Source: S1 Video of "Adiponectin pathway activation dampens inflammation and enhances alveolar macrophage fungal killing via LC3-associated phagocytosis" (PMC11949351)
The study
The authors ask how adiponectin (APN), a hormone-like cytokine made mainly by fat tissue, affects the responses of mouse alveolar macrophages (AMs) to the fungus Aspergillus fumigatus. They compare AMs from wild-type mice and mice lacking APN (Adipoq-/-), cultured ex vivo.

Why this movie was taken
It follows uptake and viability of conidia (spores) in live AMs. Left panel: WT; right panel: Adipoq-/-. AMs were given FLARE conidia, about one per cell, and by the methods imaged live after 6 hours (confocal, 40X water immersion). FLARE conidia carry two labels: DsRed, which reports viability and is lost when a conidium dies, and a tracer dye, AF633, on the conidium, which marks it alive or dead. Colours overlie brightfield; red/orange is probably DsRed and green probably AF633, but the paper does not state the display colours. Black arrows mark live conidia at T=0 min; white arrows mark conidia at T=8 min. The movie spans 8 min; there is no printed clock or scale bar, and many frames are repeats.

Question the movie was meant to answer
What happens to the conidia and their two labels in WT and Adipoq-/- macrophages over time, and do the two differ?

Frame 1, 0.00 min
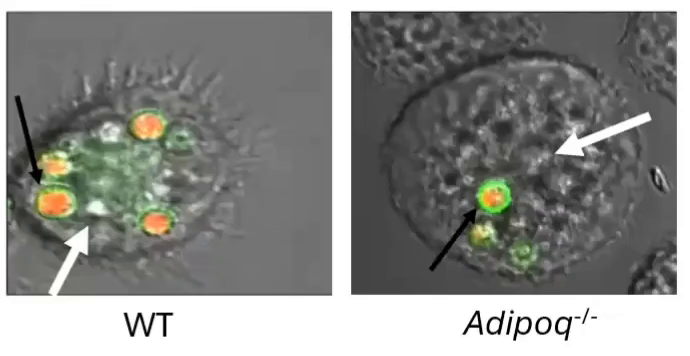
Alveolar macrophages are the lung's resident phagocytes. They normally engulf inhaled *Aspergillus* conidia into phagosomes, which mature by fusing with lysosomes; acid, hydrolases and oxidants then kill the spore. FLARE conidia report the outcome: a living conidium makes DsRed inside an AF633-labelled wall, while a killed one loses DsRed but keeps the tracer. The experiment asks whether macrophages lacking adiponectin handle and kill conidia differently from wild-type cells.

About six hours into the encounter, both macrophages appear to have already taken up conidia, since the spores lie within the cell outlines, though one optical plane cannot strictly prove internalisation. The WT cell, fringed with fine projections, holds four conidia with DsRed, most clearly rimmed by AF633, so they are probably alive. A fainter ring beside the uppermost one lacks DsRed and may be a dead spore. Diffuse tracer-channel signal fills the cell centre, perhaps dye shed from degraded walls into endolysosomes, or autofluorescence.

The *Adipoq*-/- cell is rounder, smoother-edged and packed with granules or vesicles. It contains one live conidium with a strong tracer rim, one with weak DsRed and one essentially tracer-only. Killing may therefore be under way in both cells, but one cell per genotype cannot establish a difference.

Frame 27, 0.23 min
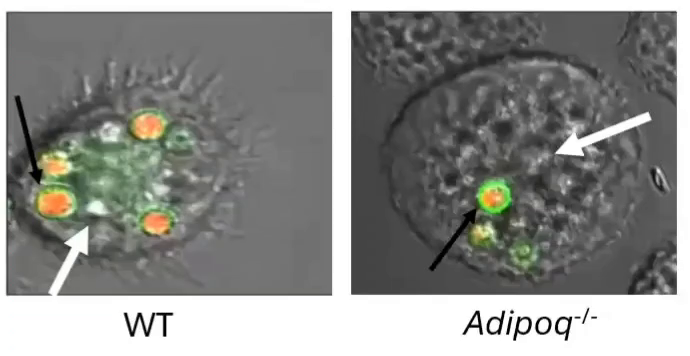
Neither macrophage visibly changed the state or position of its conidia. In the WT cell the same four spores keep DsRed, and in the *Adipoq*-/- cell the strongly rimmed spore keeps its DsRed core, while its neighbours remain weak in DsRed or tracer-only. The WT projections and the granules of the knockout cell also hold still. Because vesicles in live macrophages usually jiggle within seconds, this complete stillness probably reflects repeated frames, so it is not evidence that phagosomes are stalled or that spores are resisting killing.

The sites marked for the 8-minute conidia hold no DsRed-positive spore yet: cytoplasm beside the diffuse tracer signal in WT, and unlabelled granular cytoplasm in the knockout. Because only one thin plane of each cell is in view, conidia could already lie there at another depth. An appearance at these sites would therefore not by itself show phagosome transport or new uptake.

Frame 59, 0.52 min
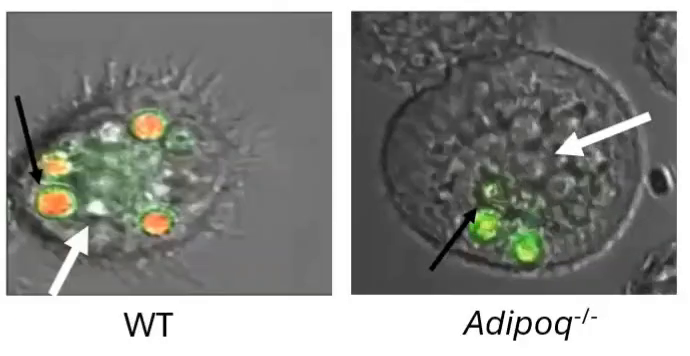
The *Adipoq*-/- macrophage is not killing its conidia in these seconds; it is being viewed at successive depths, which shows that it holds three DsRed-positive, probably live, spores at different heights. The arrowed spore is sharp first, then loses DsRed and AF633 together, while its two neighbours gain a bright tracer rim and a DsRed core before dimming in turn. A dying FLARE spore should lose DsRed but keep its tracer, and probably more slowly. The cell edge, the granules and the particle outside the cell all change contrast too, as expected of a focal shift.

This corrects my earlier reading of the neighbours as weak or dying: the one called tracer-only clearly contains DsRed when in focus. By the same logic, the faint WT ring may be a spore out of plane. The spores' position within the cell outline at several depths makes internalisation more likely.

The WT cell remains unchanged, consistent with repeated frames, so no genotype difference can be inferred.

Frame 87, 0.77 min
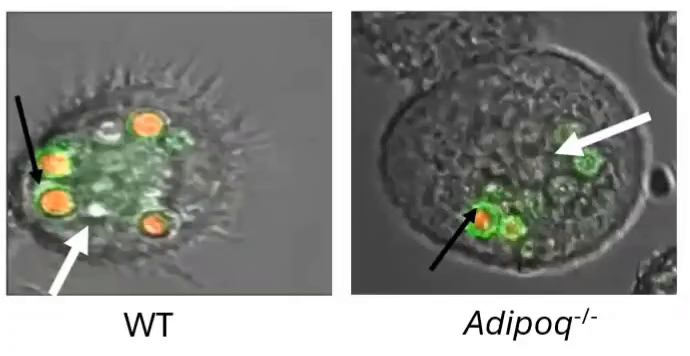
The *Adipoq*-/- macrophage now shows a larger and possibly mixed fungal load. A spore at the black arrow shows a strong DsRed core within its AF633 rim, while the one nearest the cell edge fades in both labels and another with weak DsRed sharpens between them. The strong spore appears almost where a neighbour of the originally arrowed spore had just faded. A killed spore would not regain DsRed, so two living spores stacked at different depths are a likelier reading than death followed by recovery.

Near the white arrow, a tracer-only ring brightens from a haze, with a fainter patch beside it. The ring is fairly sharp yet lacks DsRed, so it is a candidate killed conidium. It came into view already without DsRed, so killing was not witnessed, and a slice missing the core remains possible.

The WT cell finally changes: its projections and diffuse tracer signal shift slightly, and tracer strengthens beside the upper of the paired spores, possibly from a neighbouring spore coming into view. All four conidia keep DsRed, so there is no sign of killing here.

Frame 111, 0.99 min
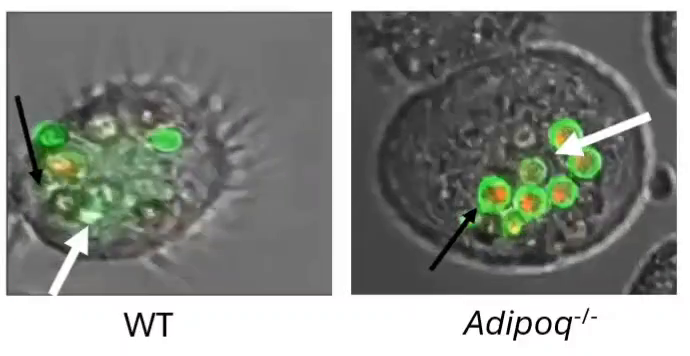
The WT macrophage now reveals two strong candidates for killed conidia. Two bodies with AF633 but no DsRed sharpen to full spore width, one above the paired spores and one at the earlier faint ring; a grazing slice would probably look smaller. Both arrive without DsRed, so they probably died earlier.

The four DsRed-positive WT spores are probably not dying. Three lose DsRed and most of their tracer rim, becoming dark, refractile rings or blurs as the cell's outline and projections also change, while the upper of the pair dims but keeps some DsRed. Losing both labels, one spore after another, fits leaving the focal plane; killing should spare AF633.

The *Adipoq*-/- macrophage holds about six spores with DsRed cores inside strong AF633 rims, plus a weaker ring. The supposed dead spore near the white arrow shows DsRed once in focus, so that reading was wrong. Dead candidates are therefore clearer in WT, a contrast consistent with weaker killing without adiponectin, but one cell each cannot establish it.

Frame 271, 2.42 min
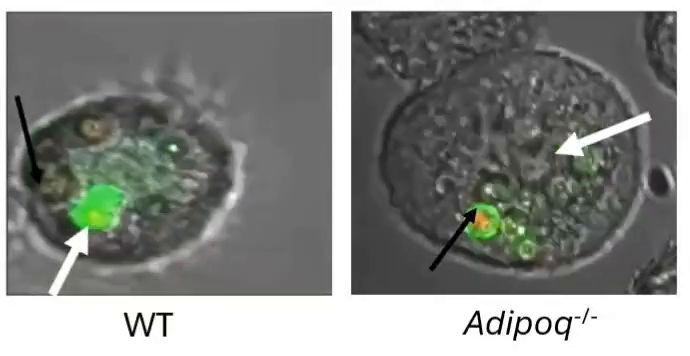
The WT macrophage holds living and probably killed conidia side by side. The four original spores show full DsRed again, but only as the same images are retraced in reverse, so this cannot confirm that they survived. Their loss of both labels together is the better evidence that dimming is not death. Across depths about seven DsRed-positive bodies appear, including one beneath the upper of the pair and another toward the far end of the cell's upper edge. Two bodies, the far-side one and the one above the pair, are filled with AF633 yet lack DsRed from where they appear to where they fade, so both were probably killed earlier.

At the WT white arrow, an irregular AF633-rich mass wider than one spore has a small core with both labels. It may be a dead or degrading conidium against one that retains DsRed.

The *Adipoq*-/- macrophage holds about twelve conidia across depths, all with DsRed cores at some level, including the formerly weak central ring. Its current sparse appearance reflects depth, not clearance. Both cells are therefore heavily loaded, and the contrast suggests weaker killing without adiponectin, but no death was witnessed.

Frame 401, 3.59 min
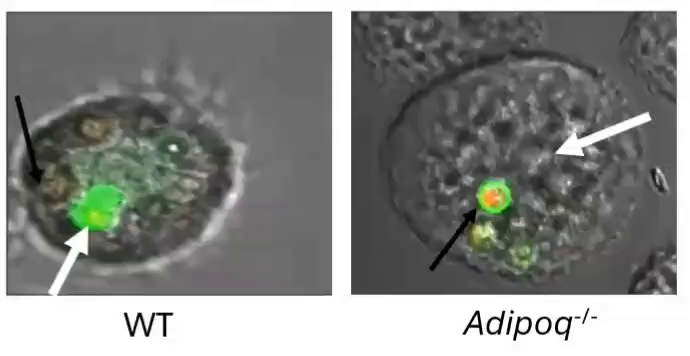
No conidium in either macrophage can be seen to die, be taken up or germinate here. The same spores come back with the same labels in forward and then reverse order, and even the WT projections and vesicles recur. A live cell would rarely do that, so these are almost certainly replays of one short image series per cell, probably taken at successive depths, and they cannot show stability over time.

The WT macrophage still shows mixed fates. The AF633 mass at the white arrow has two lobes, with DsRed confined to one, which supports a dead or degrading spore beside one still viable. The far-side body and the one above the paired spores remain filled with tracer and without DsRed.

The *Adipoq*-/- macrophage holds about twelve conidia at different heights, all DsRed-positive at some level, and the WT cell about nine or ten. Uptake was therefore uneven among cells, since about one spore was given per cell, but these two carry similar loads. All stay round without visible germ tubes, so survival here does not yet mean outgrowth. Weaker killing remains plausible, but unproven from one cell.

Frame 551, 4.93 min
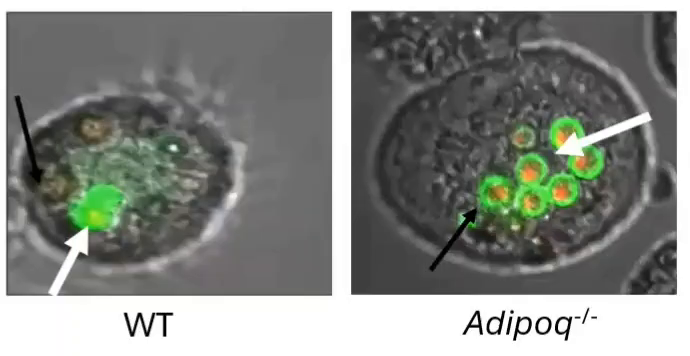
The *Adipoq*-/- macrophage holds about half of its living fungal burden as one tight cluster. As the plane shifts, six conidia with strong DsRed cores inside full AF633 rims come into focus together, several touching. They may have been engulfed as a clump, or their phagosomes may have gathered after separate uptake; a clump would help explain a load far above one spore per cell. The central ring and the smaller one beyond it look pale until DsRed appears inside them, so neither is a convincing dead spore. Only a tracer-only patch by the black arrow lacks DsRed, and it could be the edge of a spore lying mostly at another depth.

Each spore spans roughly a ninth of the cell's width, which, for a typical alveolar macrophage, suggests little swelling. Host restraint of germination may therefore persist without efficient killing.

The WT macrophage does not visibly change. The knockout's cluster and granules also freeze after focusing, probably through repeated frames, so this stillness says nothing about survival over time.

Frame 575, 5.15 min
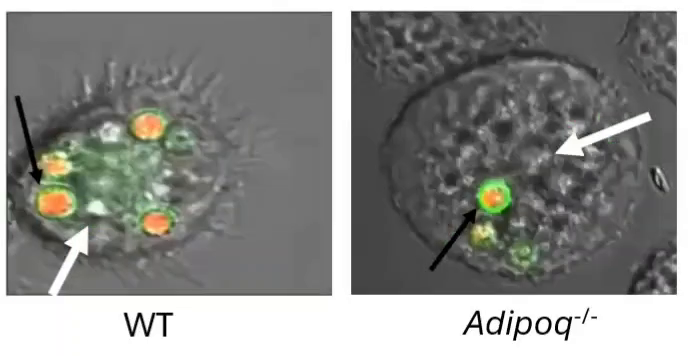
Both macrophages are back in their opening state, and this is almost certainly a restart of the same record rather than recovery of the conidia. In the WT cell four DsRed-bright spores replace the AF633-rich mass, while the *Adipoq*-/- cluster gives way to the single bright spore at the black arrow and two weaker ones. Macrophages could not rearrange their phagosomes this way together, and killed spores would not regain DsRed.

The black arrows fit this state and the white arrows the preceding one, the first and last images of each cell's series, so the authors probably treat these as T=0 and 8 min. On that reading, WT conidia largely end as tracer with little DsRed, whereas *Adipoq*-/- conidia keep DsRed, consistent with weaker killing without adiponectin. However, the original WT spores had lost tracer as well as DsRed, the living spores seen at the other end occupy different places, and the cell outlines change, so different depths still explain much of the contrast.

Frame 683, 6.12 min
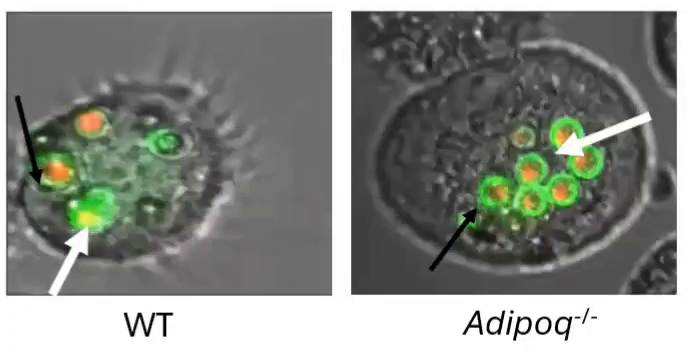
The fate of each conidium is easiest to read from how its wall and interior appear as the focal plane crosses it, since this is again almost certainly the same depth series, with no new killing or uptake. In the *Adipoq*-/- macrophage, several spores appear first as pale rings, then gain an AF633 outline and finally a DsRed core. This order fits a plane meeting the labelled wall before the cytoplasm, and it ends in the same cluster of six viable-looking spores, plus a smaller DsRed-positive ring.

Two WT bodies behave differently. The one farthest from the black arrow and the one above the paired spores each appear, brighten into a full-width AF633 disc and fade again, as strong in tracer at the centre as at the edge and without DsRed at any level. A plane crossing a living spore should have met DsRed, so both were probably killed, perhaps with dye spread through the dead spore. A WT spore near the upper one is DsRed-positive, as is one lobe of the white-arrow mass, so WT killing is incomplete.

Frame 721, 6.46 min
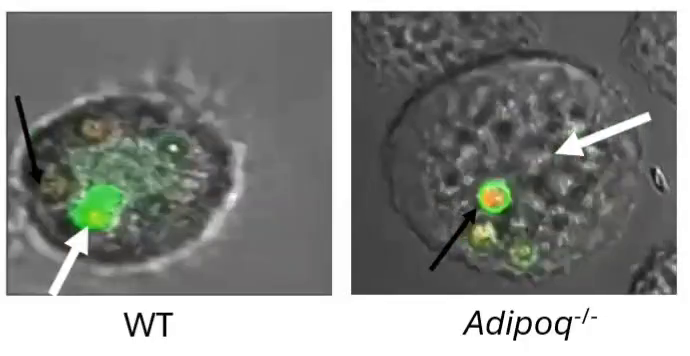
The *Adipoq*-/- macrophage has not cleared its conidia; the focal plane is probably retracing its path from the spore cluster to the opening level. The cluster disappears, then spores nearer the cell edge sharpen, and finally the single DsRed-bright spore returns, reversing the opening order. Both labels come and go together, unlike killing, which should spare AF633. The tracer-only patch by the black arrow overlaps the edge of a spore that shows a DsRed core at another depth, so it is probably part of that rim rather than a separate dead conidium.

In the WT macrophage, two spores lose DsRed and their AF633 rims one after the other, as expected if they sit at slightly different heights. The white-arrow mass keeps strong AF633 but less DsRed; its DsRed lobe may be leaving focus, and degradation there remains possible.

The knockout now shows its black-arrow state while WT shows its white-arrow state. The two cells are evidently stepped through independently, so what they show side by side is not the same moment. WT killing stays more plausible, but unwitnessed.

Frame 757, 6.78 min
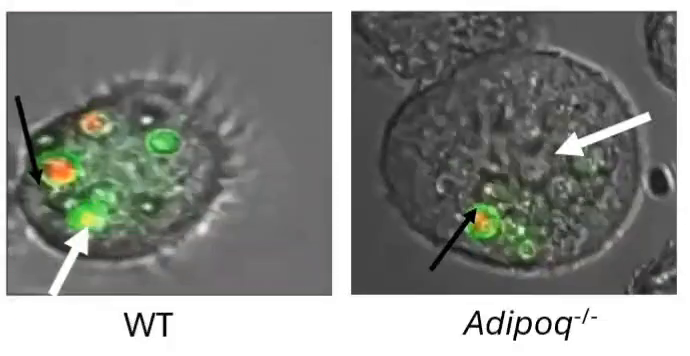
The WT macrophage's conidia show no recovery here, although two seem to regain life. The uppermost spore regains a solid DsRed core, followed by its neighbour near the black arrow, which also regains a full AF633 rim, but this is the earlier loss run backward, with the cell outline and projections reversing too. It therefore cannot prove survival. The spores were probably alive throughout and out of plane, because both labels had left together.

The far-side WT body instead fills with AF633 and never shows DsRed, keeping it a strong candidate for a killed conidium. At the white arrow, the DsRed-negative lobe fades first, leaving small vesicle-like rings, while the other keeps both labels. The lobes are therefore probably separate objects at different heights, perhaps wall debris or a dead spore beside a live one.

In the *Adipoq*-/- macrophage, three DsRed-positive spores pass through focus in turn, and the signal by the black arrow brightens again after dimming, probably because another conidium is stacked there. No killing was witnessed in either cell.

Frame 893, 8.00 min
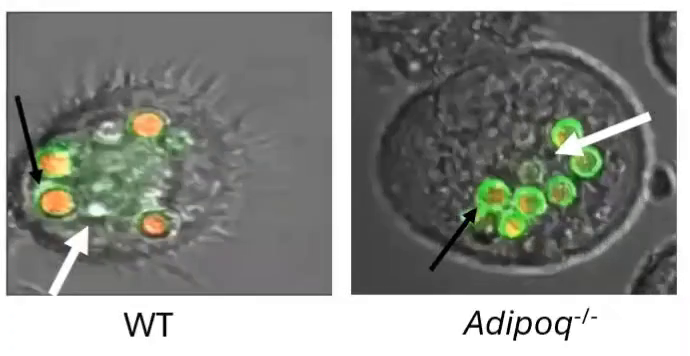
The movie ends with both macrophages carrying living conidia, and no spore was seen being killed. In the WT cell, the four original spores fade to dim rings while the AF633-rich mass sharpens, then all show DsRed again. Their cores and rims change together and the sequence runs both ways, so this is refocusing or replay, not death and recovery. The last view lies close to the opening state in WT but near the cluster in the knockout. It is therefore only where replay stopped, not the conidia's state at 8 min, and it neither supports nor excludes the arrows as a T=0 to 8 min comparison.

Two differences survive the cycling. In WT, the far-side body and the one above the paired spores are filled with AF633 without ever showing DsRed, so both were probably killed before filming; the DsRed-negative lobe is a weaker candidate. The *Adipoq*-/- cell holds about twelve conidia across depths, all DsRed-positive at some level, even the pale central ring. This fits weaker killing without adiponectin. Heavier loading is a poor alternative, since the WT cell carries about nine or ten, but cell-to-cell variation is not excluded.

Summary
Alveolar macrophages engulf conidia into phagosomes, where acid, enzymes and oxidants can kill them. A killed FLARE conidium stops making DsRed, which fades, while AF633 stays (PMC5508861). About six hours after exposure, both cells appear to have conidia inside, though uptake itself was not filmed. The whole movie is one series of about 12 images for WT and 11 for *Adipoq*-/-, each run forward and backward independently and restarted at 5.15 min. Each DsRed-positive spore is sharp in only a few successive images, usually losing both labels together while staying nearly in place and as the cell outline changes, so the series is probably one of depth. The WT macrophage shows four DsRed-bright spores at 0.00 min. Further levels add two more, an AF633-rich mass with DsRed in one lobe (3.59, 6.12 min), and two bodies filled with AF633 but lacking DsRed, one above the pair and one on the far side (0.99 min). The *Adipoq*-/- macrophage shows three labelled spores at 0.00 min, a cluster of six with DsRed by 6.12 min, and about twelve across all levels. The original WT spores' DsRed is absent at about 1.1–1.9, 2.2–2.7, 3.3–5.15, 6.1–6.8 and 7.2–7.6 min, returning by replay rather than recovery. No conidium visibly died, entered or germinated.

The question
The movie answers this partly. It shows the conidial state in each cell, but not a convincing change over time. In WT, about seven bodies show DsRed, while two AF633-filled bodies lack it at every level (0.99 min) and were probably killed earlier; one lobe of the white-arrow mass may also be degraded (3.59 min). In *Adipoq*-/-, all of about twelve conidia show DsRed cores at some level (4.93, 6.12 min), and no convincing dead one was found. This contrast fits weaker killing without adiponectin. The arrows fit the first and last images of each series, so the authors probably mean these as T=0 and 8 min, but depth alone could explain that difference. With one cell per genotype and series that cut off spores at both ends, the movie cannot establish a difference in killing or uptake.

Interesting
1. Both macrophages are heavily loaded, about nine or ten conidia in WT and twelve in *Adipoq*-/- (six clustered, 6.12 min), despite roughly one being given per cell. A cell may engulf a clump, or its phagosomes may gather. The cluster is clear, its cause unknown. Similar loads make overload a poor explanation for the contrast in dead spores. Counting conidia in many cells and filming uptake would test this.

2. Diffuse tracer-channel signal fills the WT cell centre (0.00 min) but is not evident in the knockout, whose live spores keep strong rims. It stays almost equally strong at every level, unlike the spores. WT phagosomes may strip labelled wall into endolysosomes. Confidence is low, because autofluorescence or display settings could explain it. Unlabelled conidia, cells without spores and LAMP1 or lysosomal dyes would help.

3. The WT cell bears fine projections, while the knockout is smoother and more granular. Adiponectin might affect actin or activation state. Confidence is low with one cell each, and depth matters: the WT fringe blurs and its edge smooths at the other end of the series. Actin staining and three-dimensional imaging, with and without conidia or added adiponectin, would test it.

